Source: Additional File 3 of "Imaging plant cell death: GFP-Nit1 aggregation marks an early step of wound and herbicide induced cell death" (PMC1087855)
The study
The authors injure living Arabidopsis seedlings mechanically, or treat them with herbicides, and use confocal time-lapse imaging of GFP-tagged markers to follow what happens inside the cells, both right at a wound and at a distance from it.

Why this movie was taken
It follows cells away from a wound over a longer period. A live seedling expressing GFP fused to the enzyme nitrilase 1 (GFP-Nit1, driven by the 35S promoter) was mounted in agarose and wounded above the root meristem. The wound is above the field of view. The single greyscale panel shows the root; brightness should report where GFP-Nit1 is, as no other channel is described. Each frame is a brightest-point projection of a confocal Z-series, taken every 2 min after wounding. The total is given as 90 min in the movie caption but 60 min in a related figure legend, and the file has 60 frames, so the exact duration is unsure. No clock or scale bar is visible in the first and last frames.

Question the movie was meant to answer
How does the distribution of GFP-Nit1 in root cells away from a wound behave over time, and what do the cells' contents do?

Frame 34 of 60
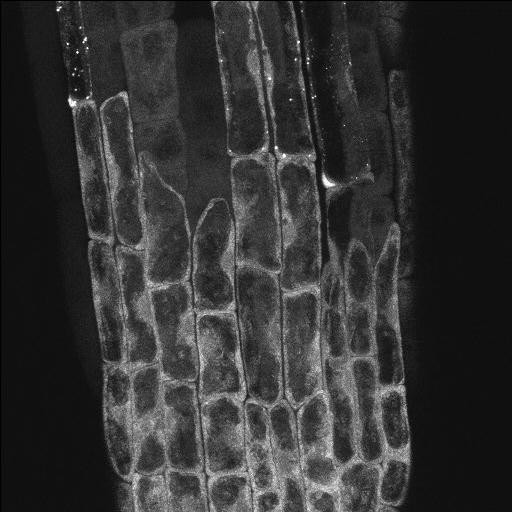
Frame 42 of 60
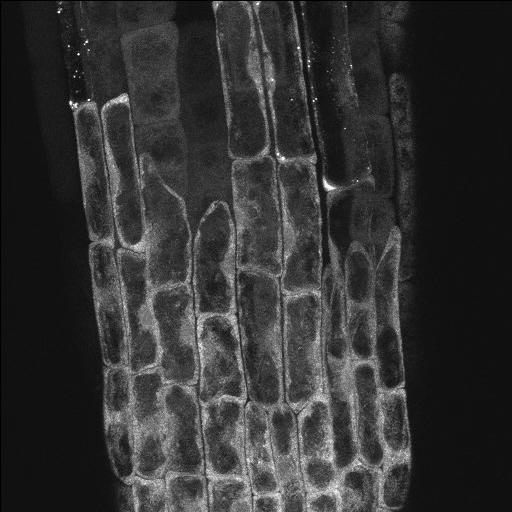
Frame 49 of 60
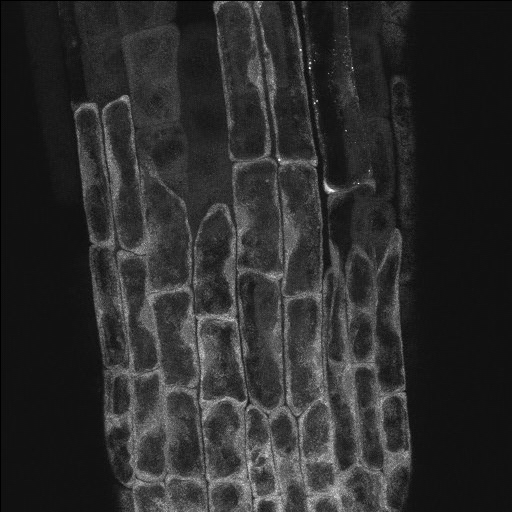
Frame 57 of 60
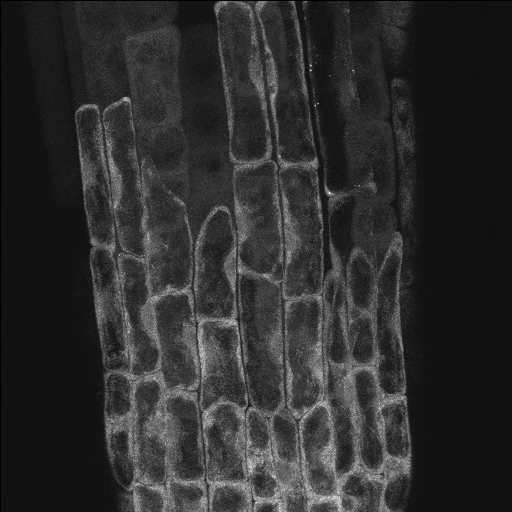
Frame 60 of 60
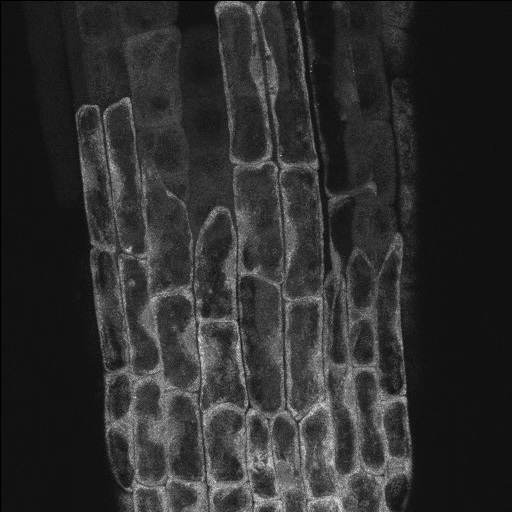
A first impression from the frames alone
A persistently aggregated cell abruptly loses all its GFP-Nit1. Seen: the cell stays punctate without cytosolic return long after the cell below has cleared, then its puncta and outline signal disappear over about frames 42-47 while the cell below keeps its outline. The notes report a transient round body inside. Inference: membrane rupture and leakage would account for the lack of a replacing cytosolic signal, but puncta too large to leak would first have to dissolve or be digested. Vacuole collapse, releasing proteases and acidifying the cell contents (which dims GFP), could remove both puncta and soluble signal at once. No membrane or pH marker separates these.

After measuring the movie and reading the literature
One unrecovered root cell dims, then fills evenly
In a wounded root where neighbouring cells recover, one outer cell keeps its protein clumps for most of the movie, then loses them over about five frames while a small round body lights up, and about ten frames later it fills evenly with a faint glow; this looks like delayed cell death, though the movie has no death, vacuole or pH marker to prove it.

What cannot be tested comes first. This is one cell in one movie with one channel and no Z-series. Death, vacuole collapse, acid dimming and the nature of the round body are inferences.

This root was wounded above the field. Most cells show GFP-Nit1 in clumps and then return it to the cytosol. One narrow outer cell at the upper left does not: its puncta remain until frame 40, long after the cell below has cleared.

The loss of puncta is real. By frame 46, 19 of 20 peaks are at or below a third of baseline, while neighbouring tissue falls 6-7%. Bright puncta fade in place without broadening. The movie's own focus jump, on the right flank at frames 11-12, looks different: puncta and the cell beneath vanish together in one frame. Weak, mostly rim peaks tend to go first, 8 of 10 against 3 of 10 bright ones at frame 42. Against a clean, abrupt event, the bright lower corner had been fading since frame 31, and the whole field dims by frame 50.

A round spot, dark until frame 43, becomes the brightest body in the cell at frame 45, with the last large drop in puncta. GFP-Nit1 is nucleoplasmic in unwounded cells, so a contracted nucleus or nucleolus is my inference.

The cell then stays a dark silhouette for about ten frames and at frames 55-57 fills evenly while body contrast disappears. In dying root cap cells, such filling is read as vacuole collapse, after acidification and nuclear leakage. On that reading, vacuole collapse did not cause the loss, against the first reader's preference; acid dimming remains open. But total cell signal doubles during the fill, tissue brightness rises at the same frames, and the grey neighbour's correlation dips at frame 56, so a focus contribution is not excluded.

The sequence was not repeated in 5 other movies. The one S2 cell counted keeps its puncta through contraction. S4 and S6 show nuclear GFP dimming before propidium iodide staining, so that part is already in the paper.

The paper uses this movie only to show reversibility, and Figure 2C crops this cell away. Nearest is Wang et al. (PMC7615778). What is left as new is one unreported, unrecovered cell. Whether it died of the wound or as ordinary root cap turnover cannot be told. A repeat with a pH-stable Nit1 tag, a tonoplast marker and propidium iodide would decide.

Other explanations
1) Focus or stage movement: about 0.15 for the loss at frames 41-46. In this movie's own example, the right flank at frames 11 to 12, puncta (p99 227 to 119) and the cell below (47 to 24) vanish together in one frame; here loss takes about five frames, with 6-7% change in neighbours. Without the Z-series, a tilt affecting only this outer cell is not excluded. For the fill at 55-57 focus is about 0.3: whole-tissue brightness rises and the grey neighbour's outlines sharpen then. 2) Vacuole collapse first, digesting and quenching together (the first reader's preference): about 0.2; the dark lumen to frame 54 speaks against it, but no tonoplast marker. 3) Membrane rupture and leakage after puncta dissolve: about 0.2; fits lasting loss; a leakage halo was not tested. 4) Acid quenching before any collapse: about 0.3 as the mechanism; the doubling at 55-60 could be unquenching, but rim-before-puncta order is not what one uniform pH drop predicts. 5) Normal recovery: under 0.05; no cytosolic outline appears. 6) Bleaching: under 0.02; timing is cell-specific. 7) Ordinary developmental death of an outer root cap cell, coincident with or hastened by wounding: about 0.3; cell type not established.

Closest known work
Nearest: PMC7615778 (opened, passages only), Wang et al., developmental death in the Arabidopsis root cap: acidification and calcium rise, nuclear envelope leakage, then late and variable vacuole collapse seen as even fluorescence. Same: late even fill after earlier changes. Differs: developmental, several markers, no aggregates, no wound. PMC1087855 (source, opened): GFP-Nit1 aggregation, nuclear contraction and GFP loss before propidium iodide in dying cells; differs in that aggregates persist in its collapsing cell and distant cells are called reversible. PMC10980337 (opened): commentary on Wang et al. Not opened, leads only: PMC3466136, PMC12187931. Left as new: one unreported cell in the reversible zone that loses its Nit1 puncta without cytosolic return, with a small body becoming visible first and an even fill about ten frames later.

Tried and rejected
Searched for a second case in this movie: none accepted. The right flank cell at frames 11-12 is a focus or stage change. The right-hand bright wedge shows no loss by maximum intensity, though by eye it dims late. A dim outer sheath cell lower left fades from 28 to 18 over frames 33-50, but has no puncta and depth drift is not excluded. S2 puncta counted for an abrupt loss: none. Body signal spreading as the source of the fill: its excess (about 350) is far below the gain of about 9,000. Could not run: depth check (no Z-series), pH, tonoplast or membrane test; leakage halo not measured. Exact minutes not assigned, as the duration is inconsistent.

